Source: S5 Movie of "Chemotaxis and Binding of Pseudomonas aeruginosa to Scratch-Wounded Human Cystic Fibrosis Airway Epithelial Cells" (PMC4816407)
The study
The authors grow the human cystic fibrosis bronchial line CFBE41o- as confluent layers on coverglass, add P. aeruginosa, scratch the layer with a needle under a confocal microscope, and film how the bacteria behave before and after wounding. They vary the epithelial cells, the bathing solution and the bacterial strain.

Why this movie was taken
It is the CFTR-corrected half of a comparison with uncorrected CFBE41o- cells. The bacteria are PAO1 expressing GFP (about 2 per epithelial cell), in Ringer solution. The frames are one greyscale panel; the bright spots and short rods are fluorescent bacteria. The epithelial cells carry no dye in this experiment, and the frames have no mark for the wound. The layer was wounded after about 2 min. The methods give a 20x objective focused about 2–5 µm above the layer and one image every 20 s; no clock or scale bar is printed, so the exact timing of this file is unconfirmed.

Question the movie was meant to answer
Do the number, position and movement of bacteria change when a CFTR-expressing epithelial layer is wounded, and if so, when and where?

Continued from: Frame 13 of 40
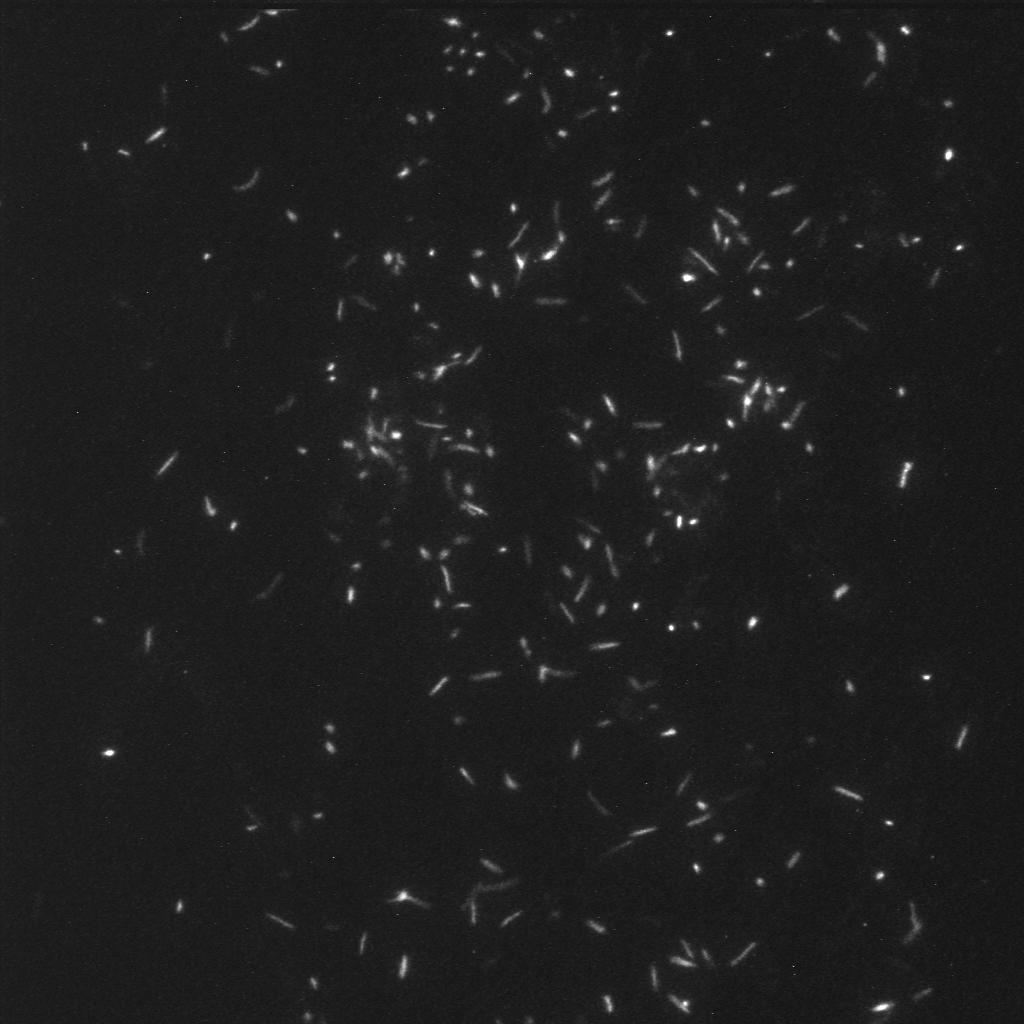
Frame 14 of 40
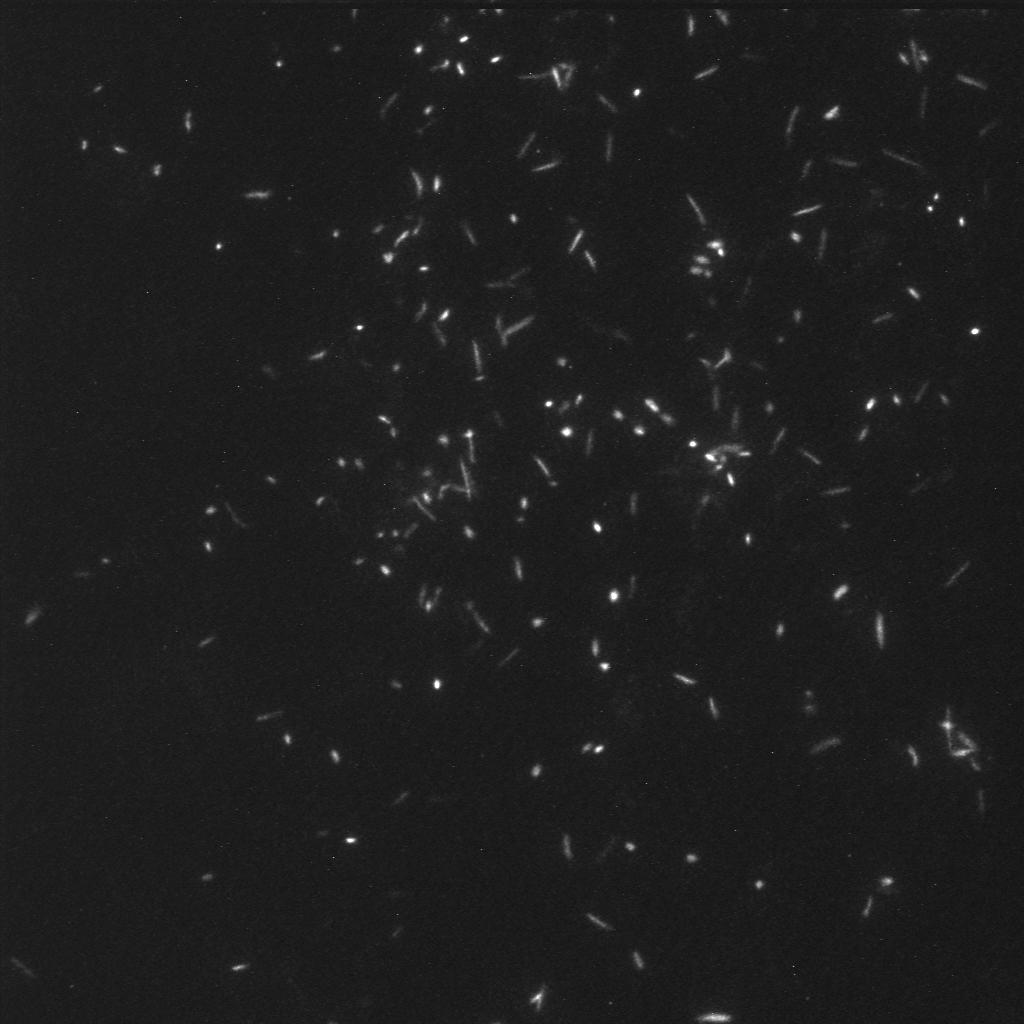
The bacteria are still trading places faster than they are settling, and the total in focus has fallen by about a seventh, mostly through loss toward the lower end of the layer. With the smaller loss in the last interval, net accumulation has probably ended. The clusters of the last note have not held: the knot between the two right-hand groups has largely dispersed, the group above it has shrunk to about six GFP-expressing cells, and swimmers have re-entered the space that had thinned beside the largest patch. That separation was therefore probably part of the ongoing turnover.

The partial ring has also opened. About half a dozen cells now crowd its upper edge, while the faint diffuse centre remains weakly visible below. A local source there could keep recruiting swimmers, but a stable lining of a damaged cell now looks less likely. The bright rod at the lower edge has left the focal slice, so its holding was probably reversible, whereas the isolated rod stays fixed. Attachment remains rare beside swimming.

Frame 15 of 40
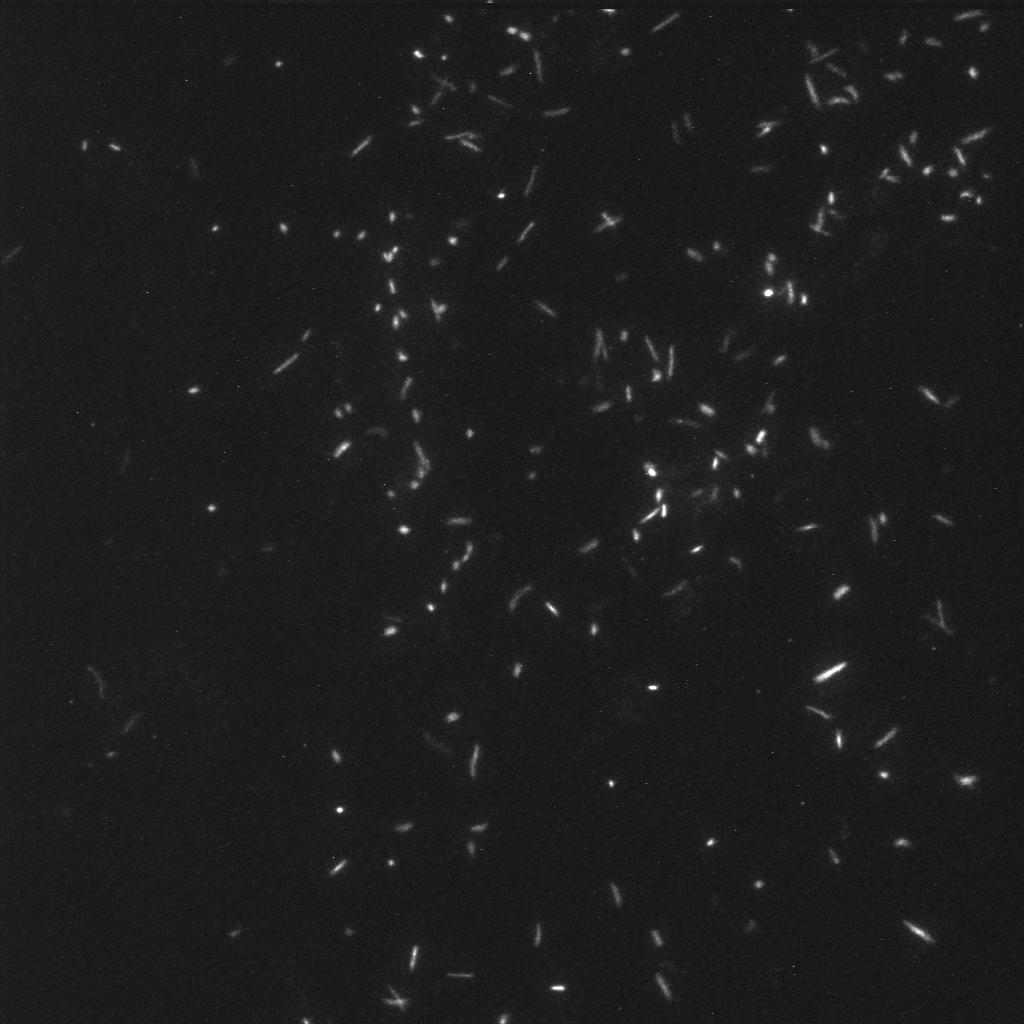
The bacteria are still reshuffling, with the number in focus about the same or slightly lower. The most striking change is in the largest patch: its GFP-expressing cells have largely left, and a gently curved file of about a dozen short spots has appeared along that side. The file follows roughly the course of the faint broken line that appeared when the layer changed, and holds about twice as many cells as equal strips elsewhere. Swimmers are therefore probably collecting along a torn margin or strand of cell remnants, though the unlabelled layer cannot show which, and the file needs to persist to count as more than a passing alignment.

In the second group, the crowd at the upper edge of the faint centre has broken up, while several cells line up on its inner side and others stay scattered around it. That supports recruitment to this region without stable binding. Another dozen or so have gathered near the upper corner beyond it. The isolated rod and a few cells on the sparse side have not moved, so attachment still does not track the crowding.

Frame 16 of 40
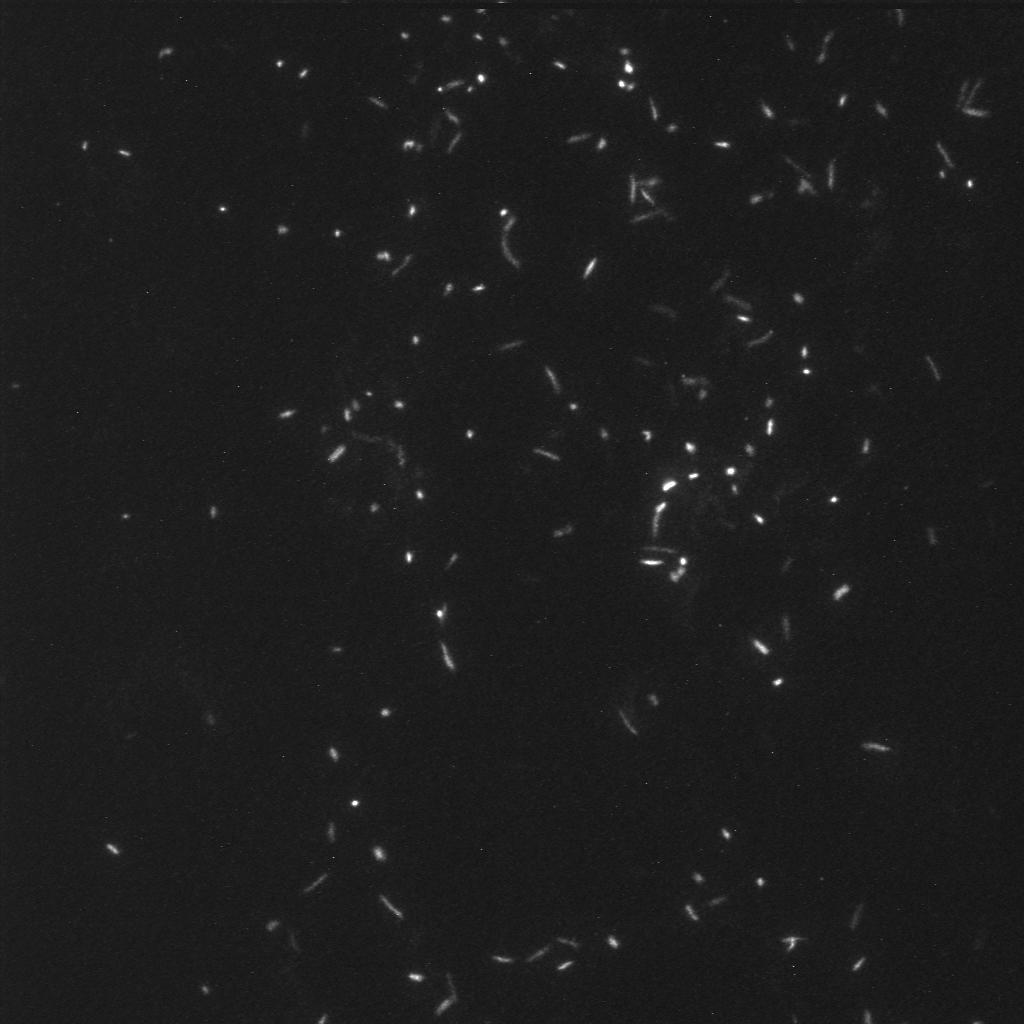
The bacteria in focus have fallen by about a fifth, the steepest drop so far, with losses across the upper corner, the lower end and the file along the old largest patch. This continues the decline of the last few intervals rather than starting it. Swimmers are probably dispersing into the fluid above as attractant gradients flatten. A focus change alone is unlikely, because the isolated rod and several cells on the sparse side remain in place and sharp.

The second group resists the loss. About eight bright GFP-expressing cells now curve around the inner and upper sides of its faint diffuse centre, continuing the line begun there. This revives the possibility that they are lining a damaged cell's edge, though most have changed position, so recruitment with exchange still fits better than firm binding.

The other file has thinned to separate cells along roughly the same course, still about three times as many as in strips off the line. That supports a boundary, probably the wound margin, where bacteria linger.

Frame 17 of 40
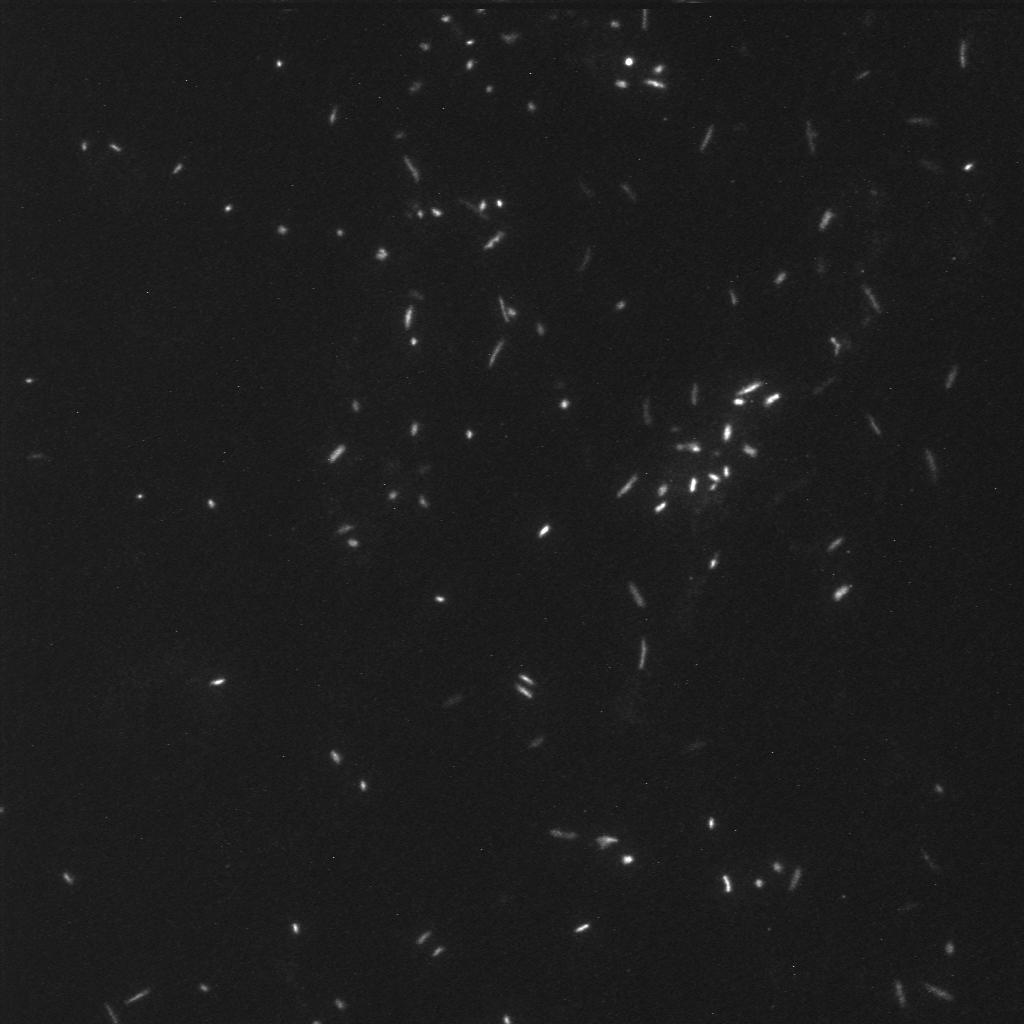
The bacteria are thinning over much of the layer while still concentrating at one site, so what remains of the response is becoming more local. The total in focus has fallen by nearly another fifth, with losses in the upper corner and along the earlier file, but the second group keeps its numbers, with about a dozen bright GFP-expressing cells above its faint diffuse centre. A source there, probably one or a few leaking cells, may outlast weaker ones nearby.

The curved line on the inner side has emptied and the cells have regrouped, which again weakens the idea of a stable lining around a damaged cell. Most are short and bright, whereas many cells elsewhere draw fainter streaks, so these bacteria may be slowing or pausing close to the layer. The other file has thinned further, so bacteria were probably visiting that margin rather than binding along it.

Two bright rods and several cells on the sparse side keep their places, so the thinning is unlikely to be only refocusing.

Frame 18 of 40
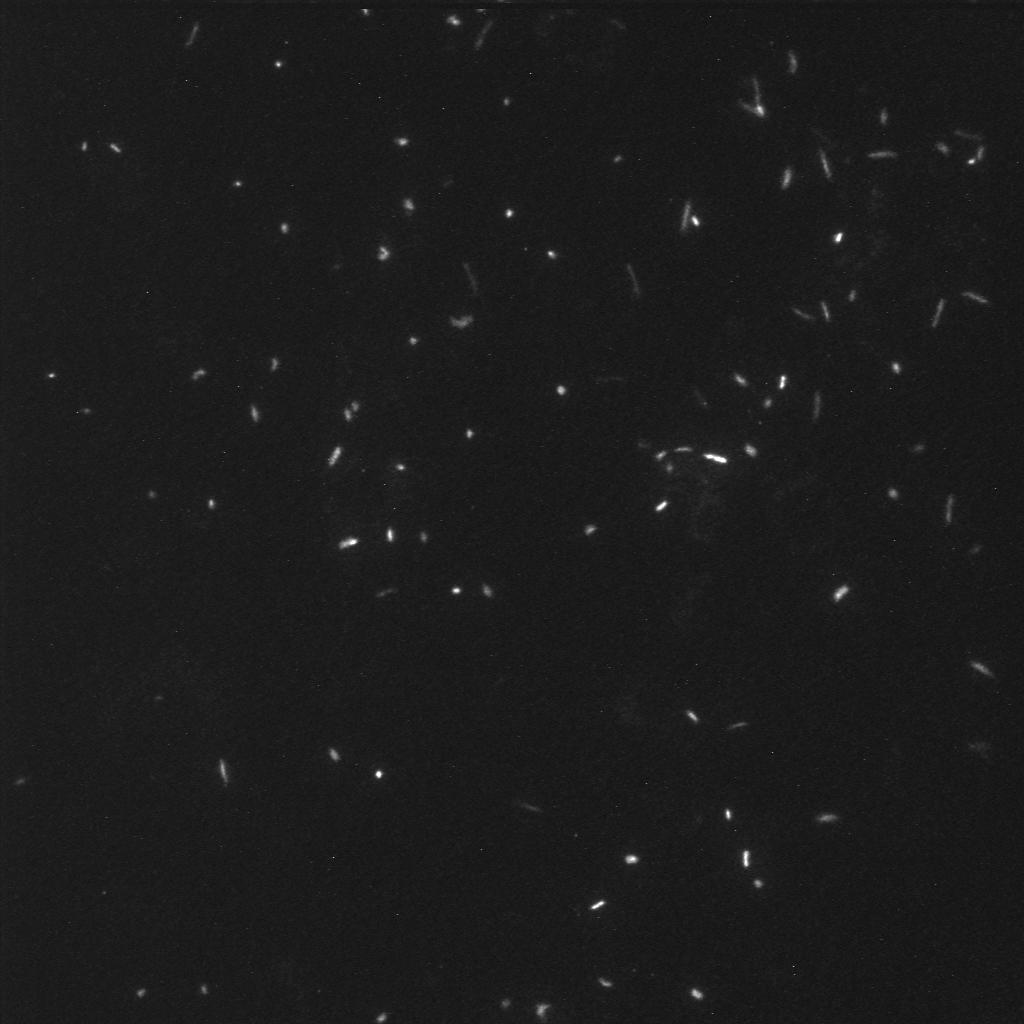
The bacteria are now dispersing even from their strongest gathering site, so the local source I thought might outlast the others looks weaker. In the second group, about a dozen GFP-expressing cells have roughly halved in one interval, and the total in focus has fallen by perhaps a sixth. Loss this fast suits swimmers that were pausing near the layer and then left, probably as leaked attractant diluted or was consumed, rather than bacteria bound to exposed surface.

A few cells resist: one bright rod beside the faint diffuse centre and a duller cell above it have kept their places while their neighbours left. Some ten or more short cells, mostly on the sparse side, are also unmoved, arguing against refocusing as the main cause. This low-turnover minority stands out more as the swimmers thin.

Streaking swimmers have increased slightly toward the upper corner, so some bacteria may have moved there, but this is within earlier fluctuations.

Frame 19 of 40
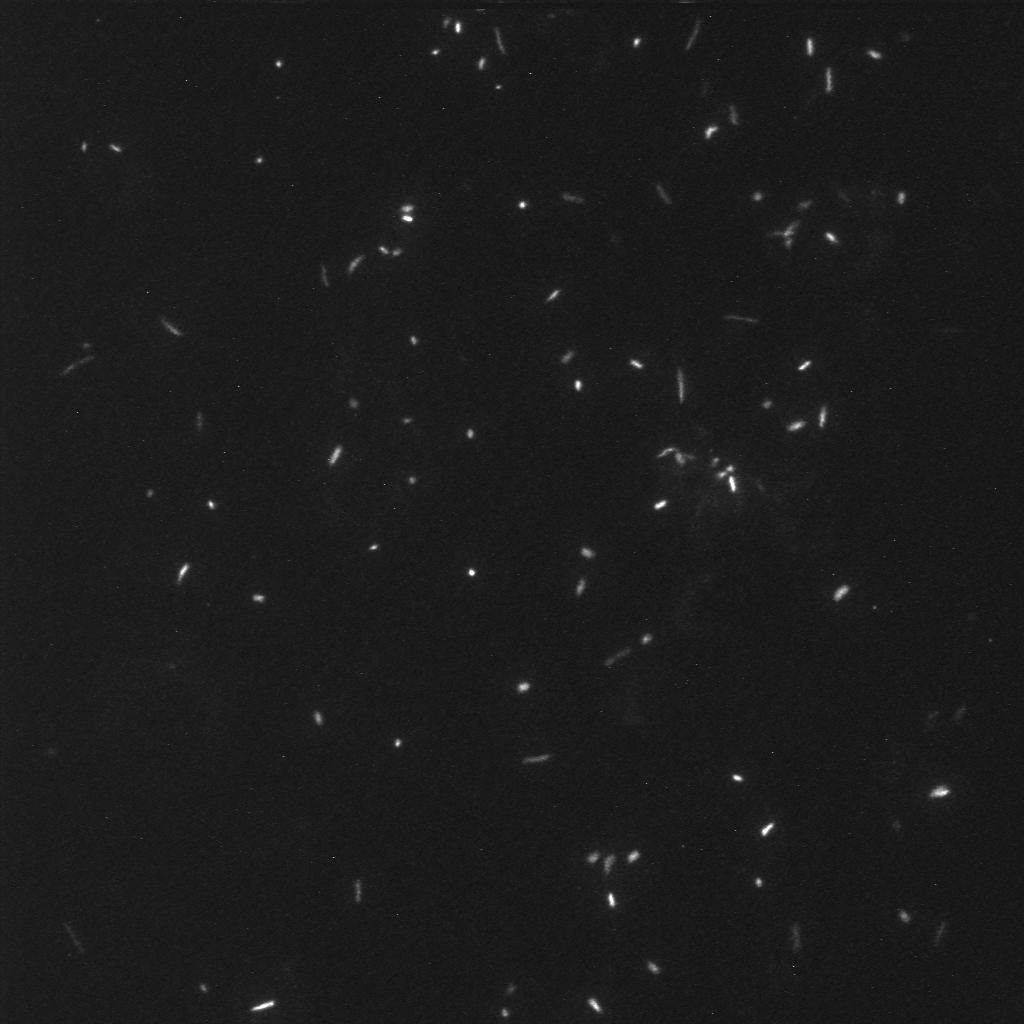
The bacteria have paused in their dispersal: the number in focus is about the same, and the second group has not kept shrinking. Four or five short GFP-expressing cells now form a tight knot at the upper edge of its faint diffuse centre, beside crossing streaks that suggest swimmers turning or meeting there. A weak attractant source probably still operates at this site, so the steep loss in the last note may have been partly turnover.

The slight gain of streaking swimmers toward the upper corner has reversed, leaving one small crossing cluster, so it was a fluctuation.

The bright rod beside the centre, the duller cell above it, the isolated rod and several cells on the sparse side all remain in place. Two irregular spots on that side now each appear as a close pair. Division is too slow to explain this in about 20 s; arriving neighbours or tethered cells wobbling during the scan are likelier.

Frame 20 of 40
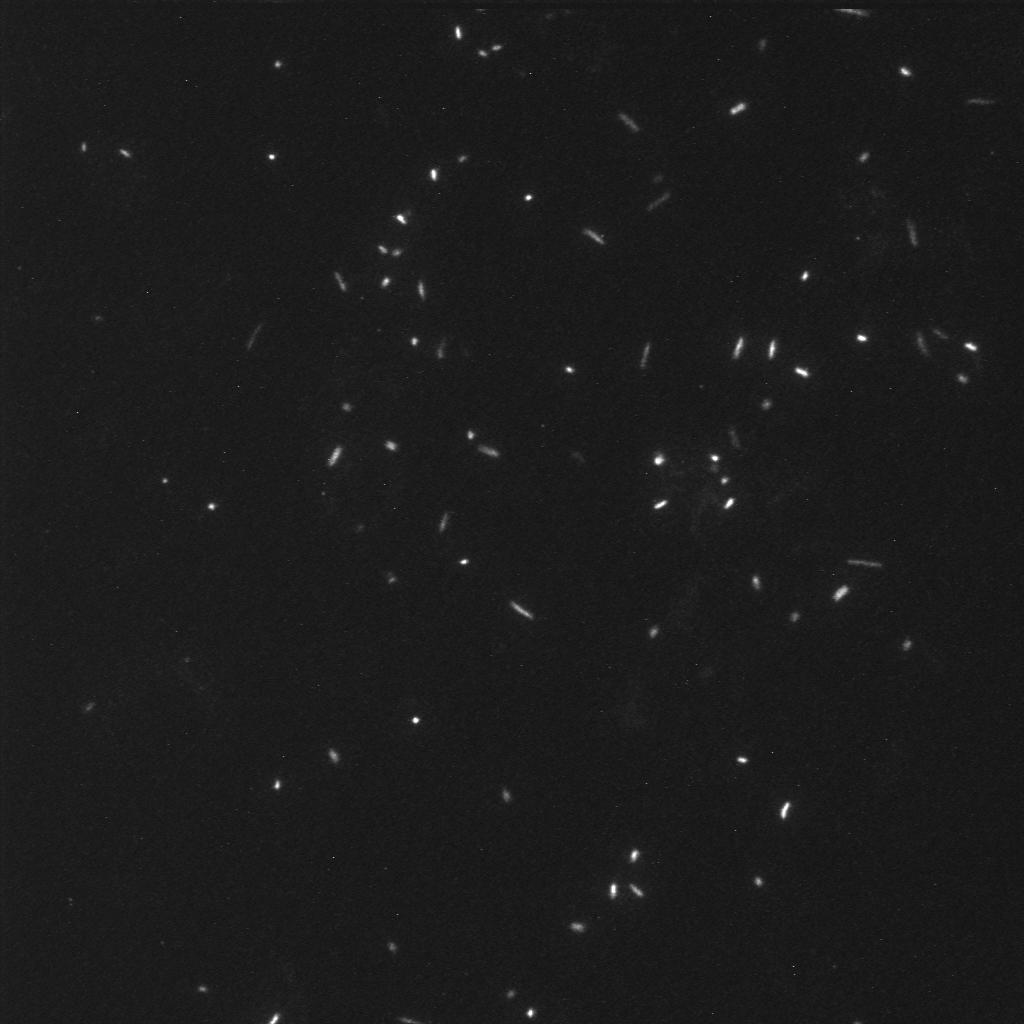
The bacteria are thinning again, which makes the last note's pause look like a brief fluctuation. The total in focus has fallen by about a tenth, and the small crossing cluster toward the upper corner has gone. At the second group, the tight knot has opened into a few separate short cells, and the crossing streaks have been replaced by one bright round spot, perhaps a GFP-expressing cell seen end-on. Any attractant still leaking there now holds swimmers only briefly, probably because its gradient has weakened.

The low-turnover minority persists. The bright rod beside the diffuse centre, the duller cell above it, the isolated rod and several cells on the sparse side remain in place. Of the two close pairs there, one has kept its spacing, so it is more likely two lingering cells than one wobbling during the scan. The other is now a single spot, as expected if a passing neighbour left. Weak holding therefore continues while crowding fades.

